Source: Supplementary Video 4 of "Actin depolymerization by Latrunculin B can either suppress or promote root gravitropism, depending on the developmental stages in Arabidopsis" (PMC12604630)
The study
The authors treat newly germinated (1.5-day-old) and older (5-day-old) Arabidopsis thaliana primary roots with Latrunculin B, a drug that depolymerises actin filaments, and examine root bending, plastid movement in root cap cells and cell elongation after the roots are turned relative to gravity.

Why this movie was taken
It is one of a pair of time series of vacuoles in root elongation zone cells; this one is the Latrunculin B-treated root and Supplementary Video 3 is the untreated control. It is a single-panel fluorescence movie, with signal in green. The paper text does not name the line or marker used for this movie, and does not give the root age, drug dose or root orientation for it (elsewhere roots were treated with 100 nM or 1 µM for 1 h). 40 frames, about 6.9 s apart if evenly spaced; the printed clock runs from 0 to 267.579 s. Scale bar 10 µm.

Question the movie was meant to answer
How much, if at all, do vacuoles in elongation zone cells move or change shape over a few minutes in a root treated with Latrunculin B?

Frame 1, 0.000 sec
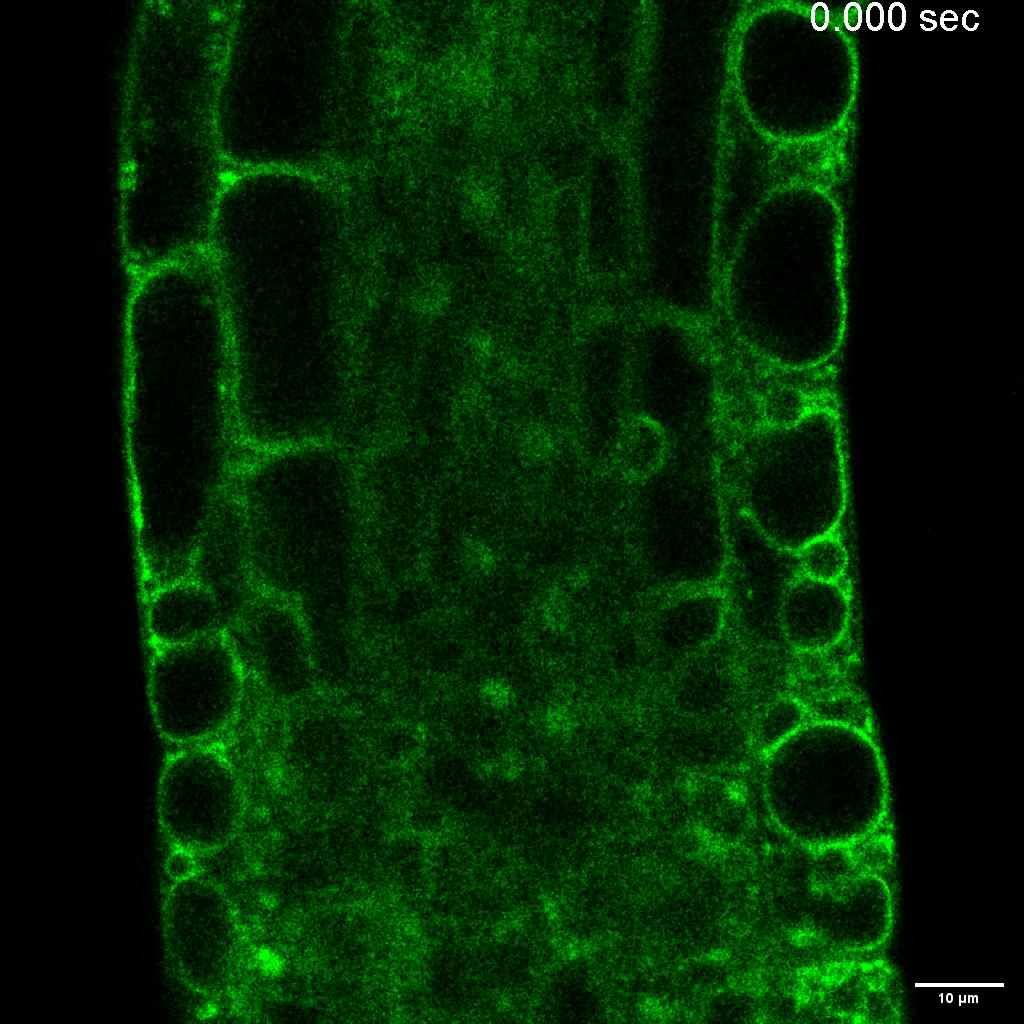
This is an Arabidopsis root in optical section: an epidermal file along each flank, cortex cells inside, and deeper tissue too blurred to read. The marker is unnamed, but it outlines dark, rounded compartments inside the cells, so it probably labels the tonoplast, the vacuole's membrane. Root cells elongate by taking up water into vacuoles, which enlarge and merge until they nearly fill the cell, so that turgor can stretch the wall with little new cytoplasm. In other work, actin filaments and myosins shape vacuoles, drive cytoplasmic streaming and move transvacuolar strands. Latrunculin B binds actin monomers and lets filaments disassemble, so the test is how much tonoplast movement remains without them.

Epidermal cells here span several stages. Toward one end, probably the root tip, they hold small, separate vacuoles amid abundant cytoplasm; farther away, one long vacuole nearly fills a cell on one flank and several cortex cells are mostly vacuole. The opposite epidermis carries smooth, near-spherical vacuoles up to about 14 µm across, with smaller ones wedged between. Such rounding could reflect membrane tension unopposed by actin, but it could also be ordinary developmental stage or cell-type difference. One frame cannot separate these, or show motion.

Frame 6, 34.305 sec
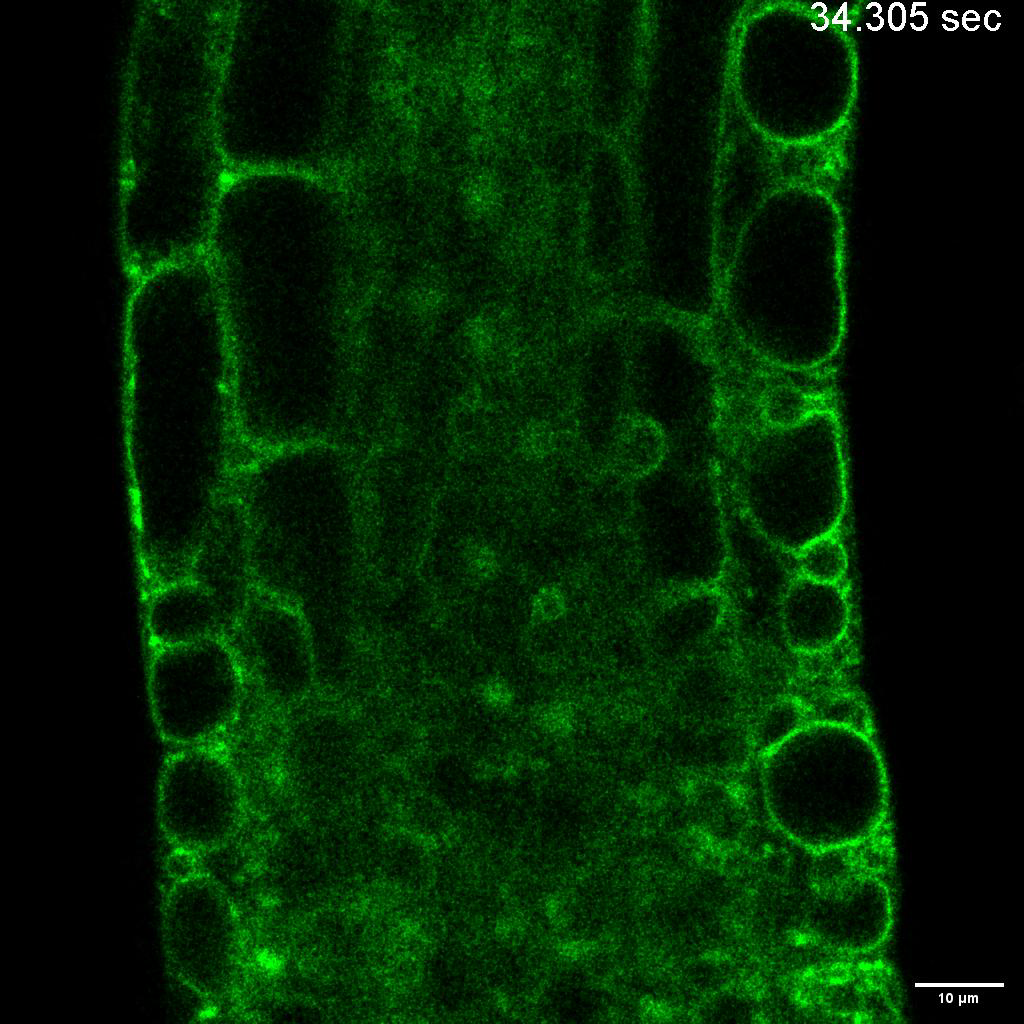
The large vacuoles keep their outlines and contacts over these 34 seconds, so little force strong enough to deform or carry them appears to be acting. The near-spherical epidermal vacuoles, the long vacuole in the opposite epidermis and the cortical vacuoles all look alike at both ends of the interval. Turgid vacuoles packed between walls would be hard to displace anyway. Vacuoles nearer the probable tip move tipward by about 0.1 µm while those farther away hardly move. That is within what root growth could give in this time, but too little yet to tell from drift.

The smaller membranes change little as well. In the epidermis with round vacuoles, a compartment about 4 µm wide, wedged above an indented vacuole, is outlined throughout. The bright knot at that vacuole's inner edge dims, though it can still be made out. It probably marks folded or stacked tonoplast, or a strand end, shifting slightly through the focal plane. No fusion or directed streaming is evident. Attributing the stillness to actin loss needs the untreated root.

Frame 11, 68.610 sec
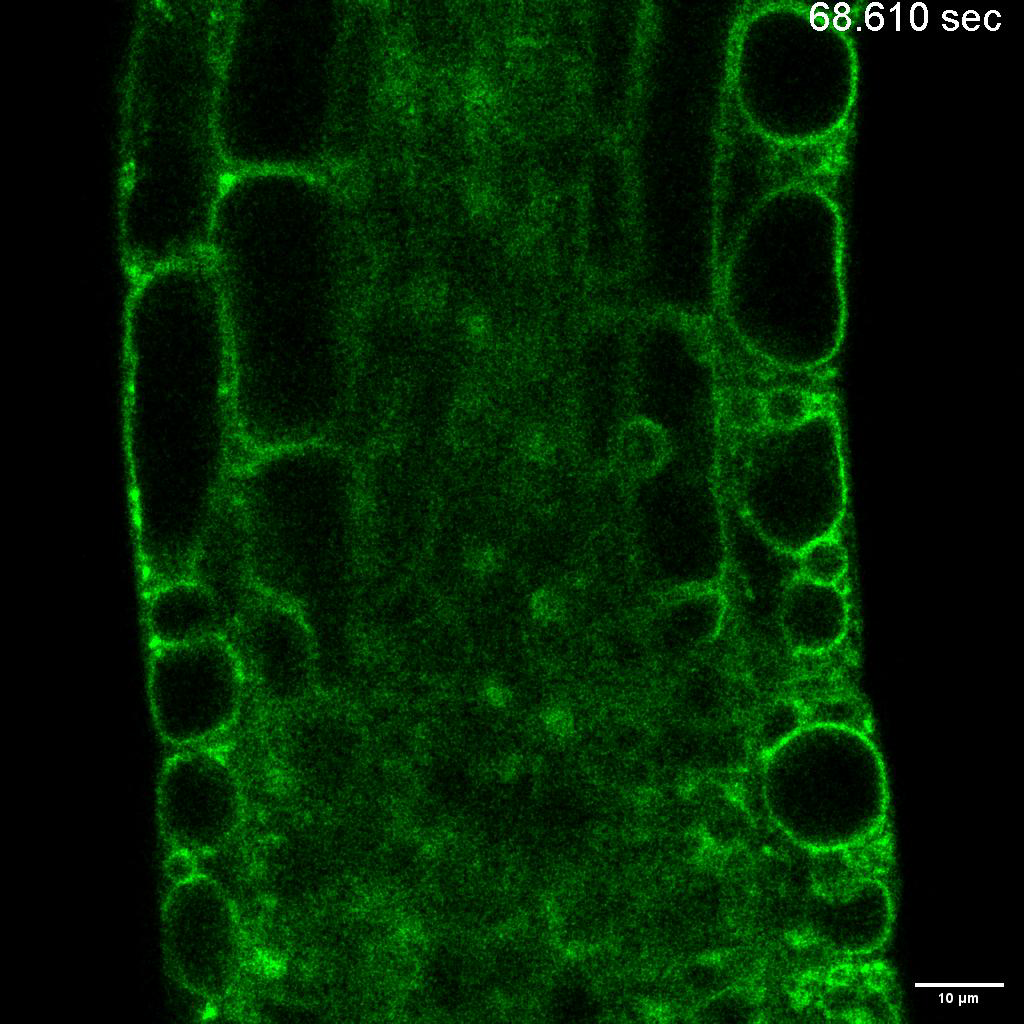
The large vacuoles keep their shapes and neighbours after more than a minute, so neither cytoplasmic forces nor pressure differences are visibly remodelling them. The near-spherical epidermal vacuoles and the smaller ones touching them keep the same contacts without fusing. Contact alone evidently does not make tonoplasts merge on this timescale; fusion also needs tethering and SNARE machinery. The tissue nearest the probable tip goes on creeping tipward, now by 0.2–0.3 µm since the start, while the far end stays put. Axial stretching would do this; uniform drift would not.

The cytoplasm-rich pockets between vacuoles stay organised. The compartment above the indented vacuole keeps its neighbour on the inner side, and those capping the largest sphere remain in place. In a cortex cell, a dome of membrane about 6 µm across bulges into the vacuole: its free side is a bright arc, while its inner side merges with the cytoplasm without a membrane of its own. Its interior gives more signal than the vacuole lumen, so it is probably tonoplast draped over an organelle such as the nucleus, or an intravacuolar "bulb", rather than a small vacuole. Its lack of travel fits weak actomyosin transport, but does not prove it.

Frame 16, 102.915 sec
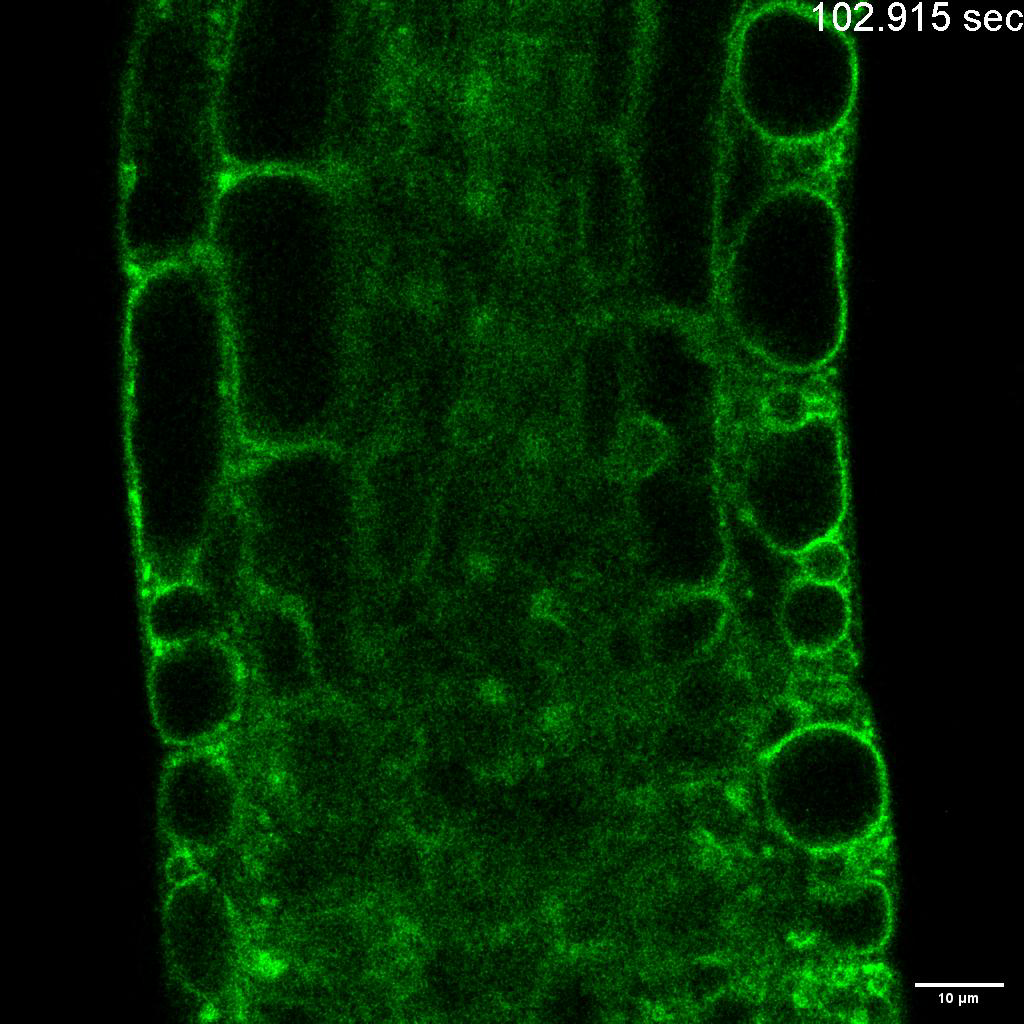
The tonoplast shows its clearest small change in a cortex cell, while the large epidermal vacuoles keep their form. At that cell's end toward the probable tip, an arc of membrane extends round the lower side to enclose most of an oval vacuole about 8 µm across. The change builds over tens of seconds and nothing travels along the cell, so slow bending or tilting of slack membrane into the section is likelier than streaming. The cortical dome keeps its place and size, although the brightest stretch of its arc dims somewhat. The curved tonoplast of the opposite cortex does not measurably alter.

The stretching continues beneath this calm: displacement since the start rises from almost nothing at the far end to 0.3–0.4 µm at the tipward vacuoles, on both flanks. A slight focal shift could affect small membranes, but the round epidermal vacuoles would hardly reveal it: moving 1 µm from the equator of a 14 µm sphere narrows its outline by only about 0.15 µm.

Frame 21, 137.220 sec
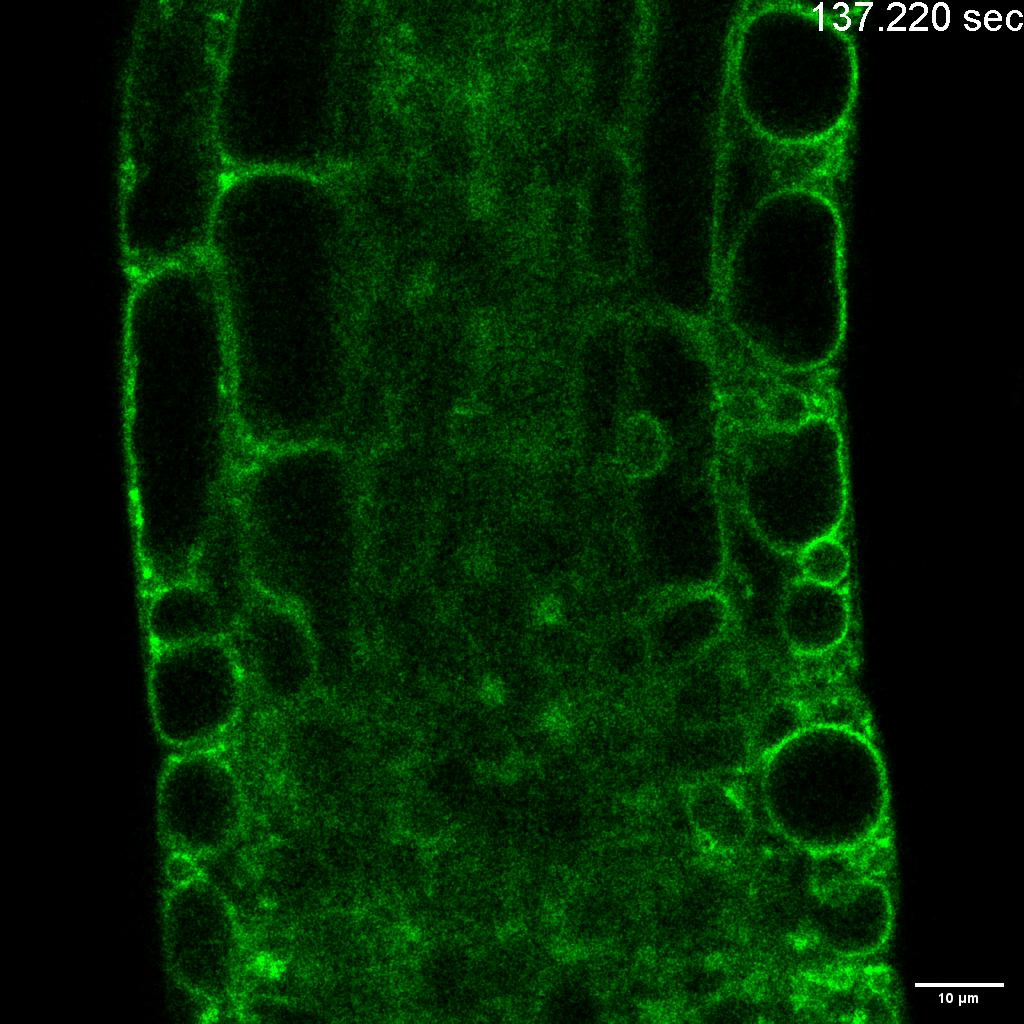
The tonoplast remains in place, and most membranes look alike from one time point to the next. The cortical dome is still about 6 µm across and attached at the same site, with no sign of opening, closing or travel. The curved tonoplast in the opposite cortex also holds its form, so there is no evidence of rapid wobbling at this time resolution.

Change is slower and more local. Just inside the largest epidermal sphere, a dim-centred compartment about 6–7 µm across, previously edged mainly by patches, gains a clearer outline on its inner side. It was there already, so it is probably a small vacuole settling or tilting into the plane rather than new assembly or fusion. Meanwhile the bright knot at the inner edge of the indented vacuole fades into the line of its tonoplast, as if a fold had flattened or left the section. The large vacuoles keep their neighbours, but the tipward pole of the largest one has advanced about half a micrometre since the start and its shootward pole less, so it is beginning to lengthen. Slow membrane rearrangement and tissue stretching therefore continue after Latrunculin B; residual actin, thermal motion and growth are not separated here.

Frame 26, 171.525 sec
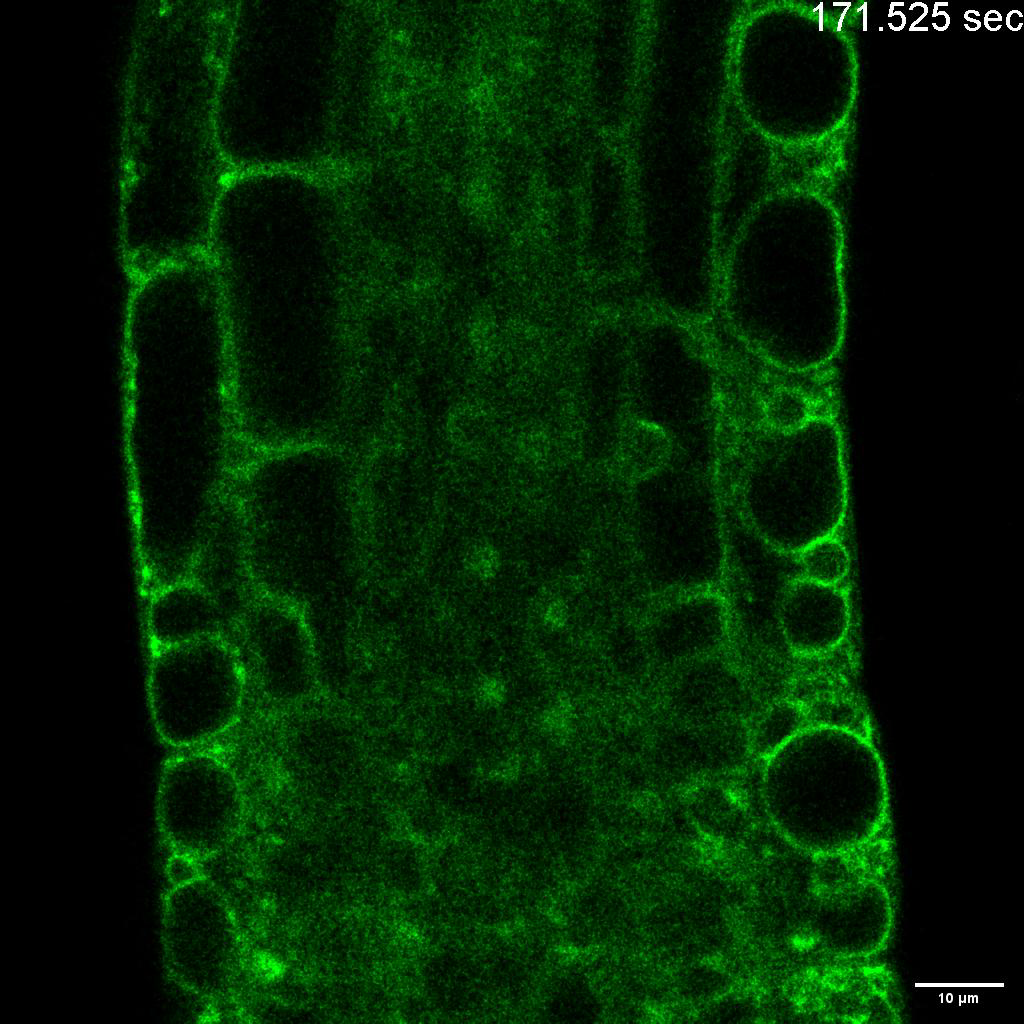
One cortical vacuole changes form while the rest of the system keeps its arrangement after nearly three minutes. The oval vacuole at the tipward end of the cortex cell loses its curved lower edge and becomes squarer over this interval, without fusing with a neighbour. It may be relaxing against its cell's walls, or its lower membrane may have tilted out of the section; one plane cannot decide.

The other small membranes do not turn over. The cortical dome stays at its site with its arc brightening again on the shootward side, the opposite cortical tonoplast stays curved, and the compartment just inside the largest sphere keeps its site and most of its outline. The compartments capping that sphere also remain. Slow membrane changes of this kind, spread over tens of seconds, argue against fast hauling by motors, but residual actin and thermal motion remain indistinguishable. The large vacuoles keep their neighbours as the tissue stretches: those nearest the probable tip have now moved 0.5–0.6 µm tipward, the far ones less than 0.1 µm.

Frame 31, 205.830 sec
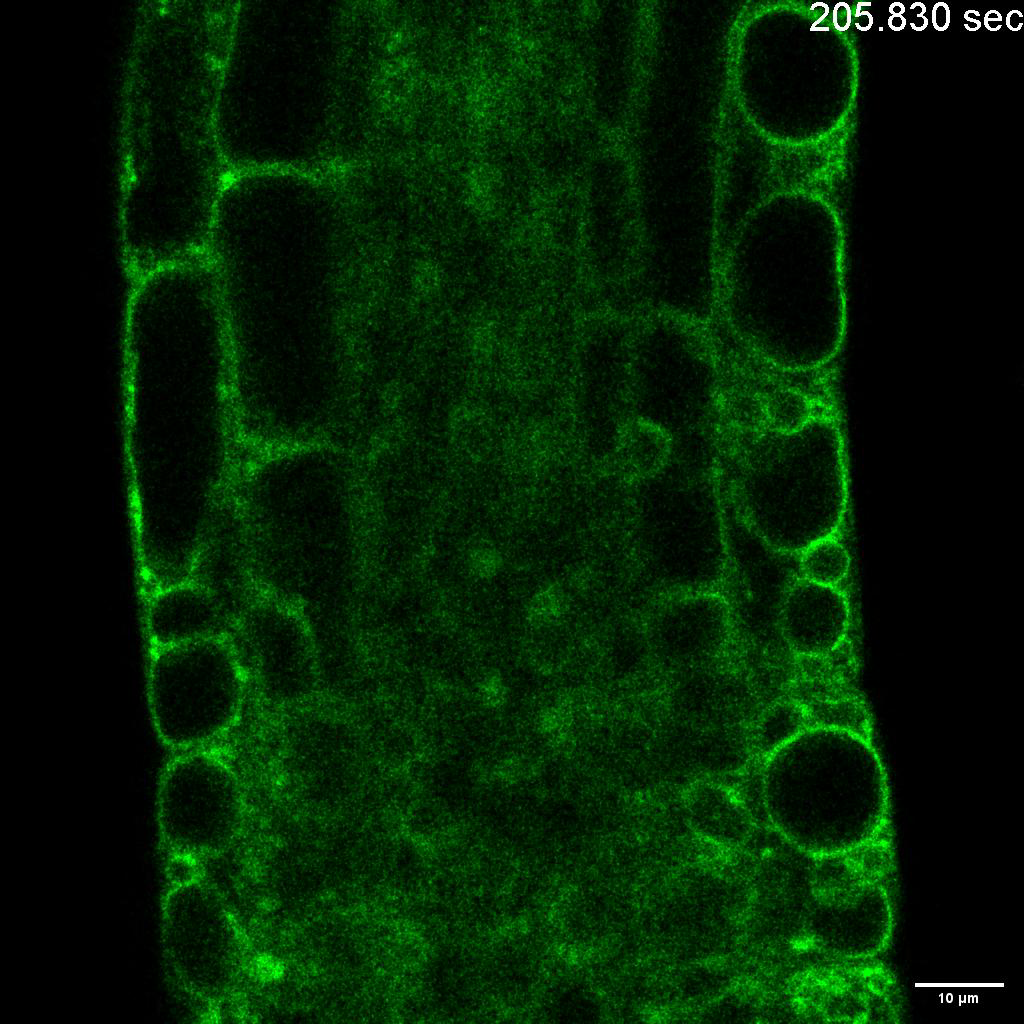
The vacuolar system is steady across this interval, and the compartment just inside the largest sphere is a lasting structure. It keeps its 6–7 µm oval outline at the same site apart from faint stretches in single time points, so there is no repeated assembly and breakdown to explain. It is held in place rather than carried along the cell.

The cortical dome stays an arc of constant size, the squarer cortical vacuole beside it keeps its new form, and both small compartments above the indented epidermal vacuole persist. In the opposite epidermis, a vacuole about 3 µm wide, wedged between two larger ones, keeps its diameter. It has moved tipward by about half a micrometre since the start together with its larger neighbours, which suggests the tissue carries it rather than transport within the cell. The largest epidermal vacuole is now about 14.4 µm long against 13.9 µm at the start, with no change in width, so it has lengthened along the root axis. None of the vacuoles fuse. Whether Latrunculin B suppressed larger movements remains a question for the control.

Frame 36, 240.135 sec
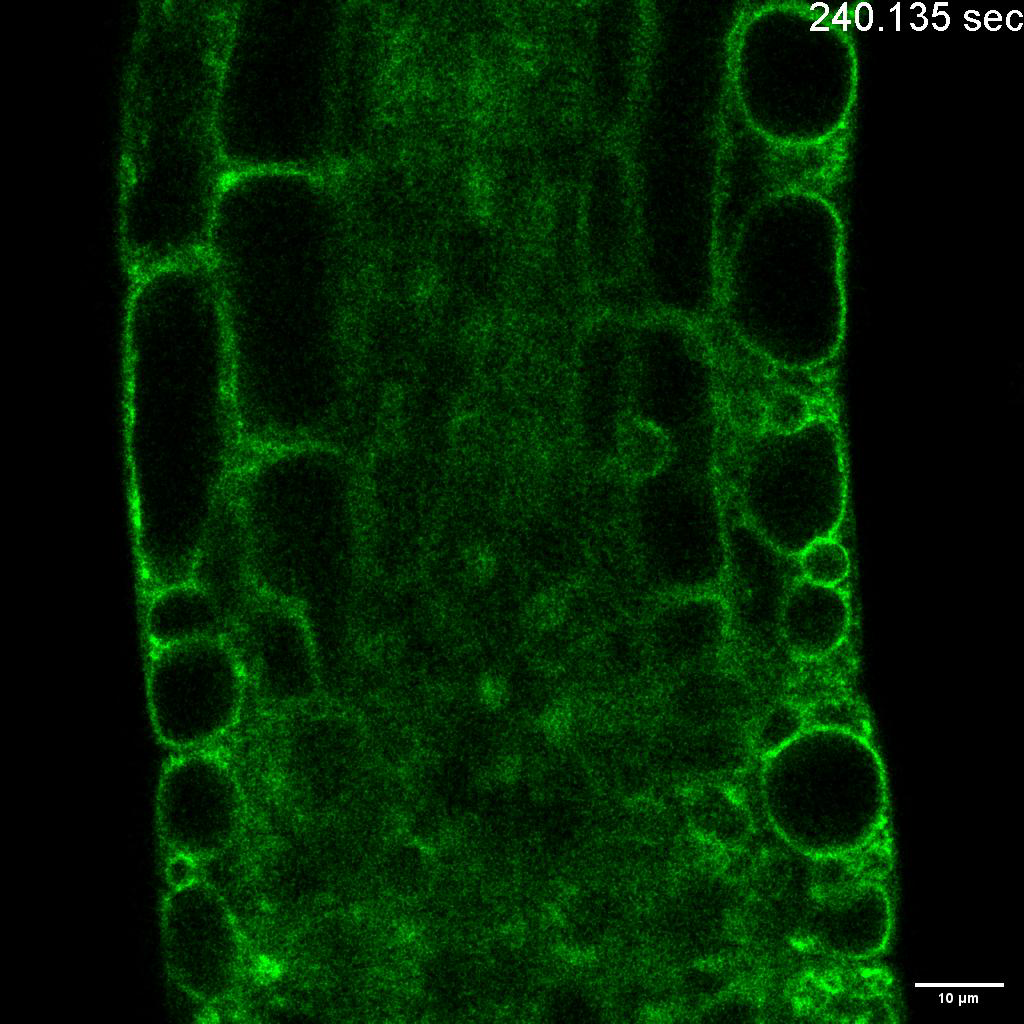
The vacuolar system remains in the same state after four minutes: small vacuoles and slack membranes keep their sites, and the large vacuoles keep their shapes and contacts while the tissue creeps tipward. In the epidermis opposite the largest sphere, the small wedged vacuole still shows its rounded, open lumen at an unchanged diameter, so it has neither emptied nor merged with the larger vacuoles that touch it.

The compartment just inside the largest sphere stays outlined, the cortical dome keeps its arc, and the opposite cortical tonoplast keeps its curve. This persistence suggests that these membranes are confined, perhaps by crowded cytoplasm or attachments to neighbouring organelles, with no visible hauling by motors. Confinement does not itself reveal whether actin is absent, because residual filaments could also hold them. The tipward displacement is now about 0.7–0.9 µm at the epidermal vacuoles nearest the probable tip, against 0.1–0.2 µm at the far end.

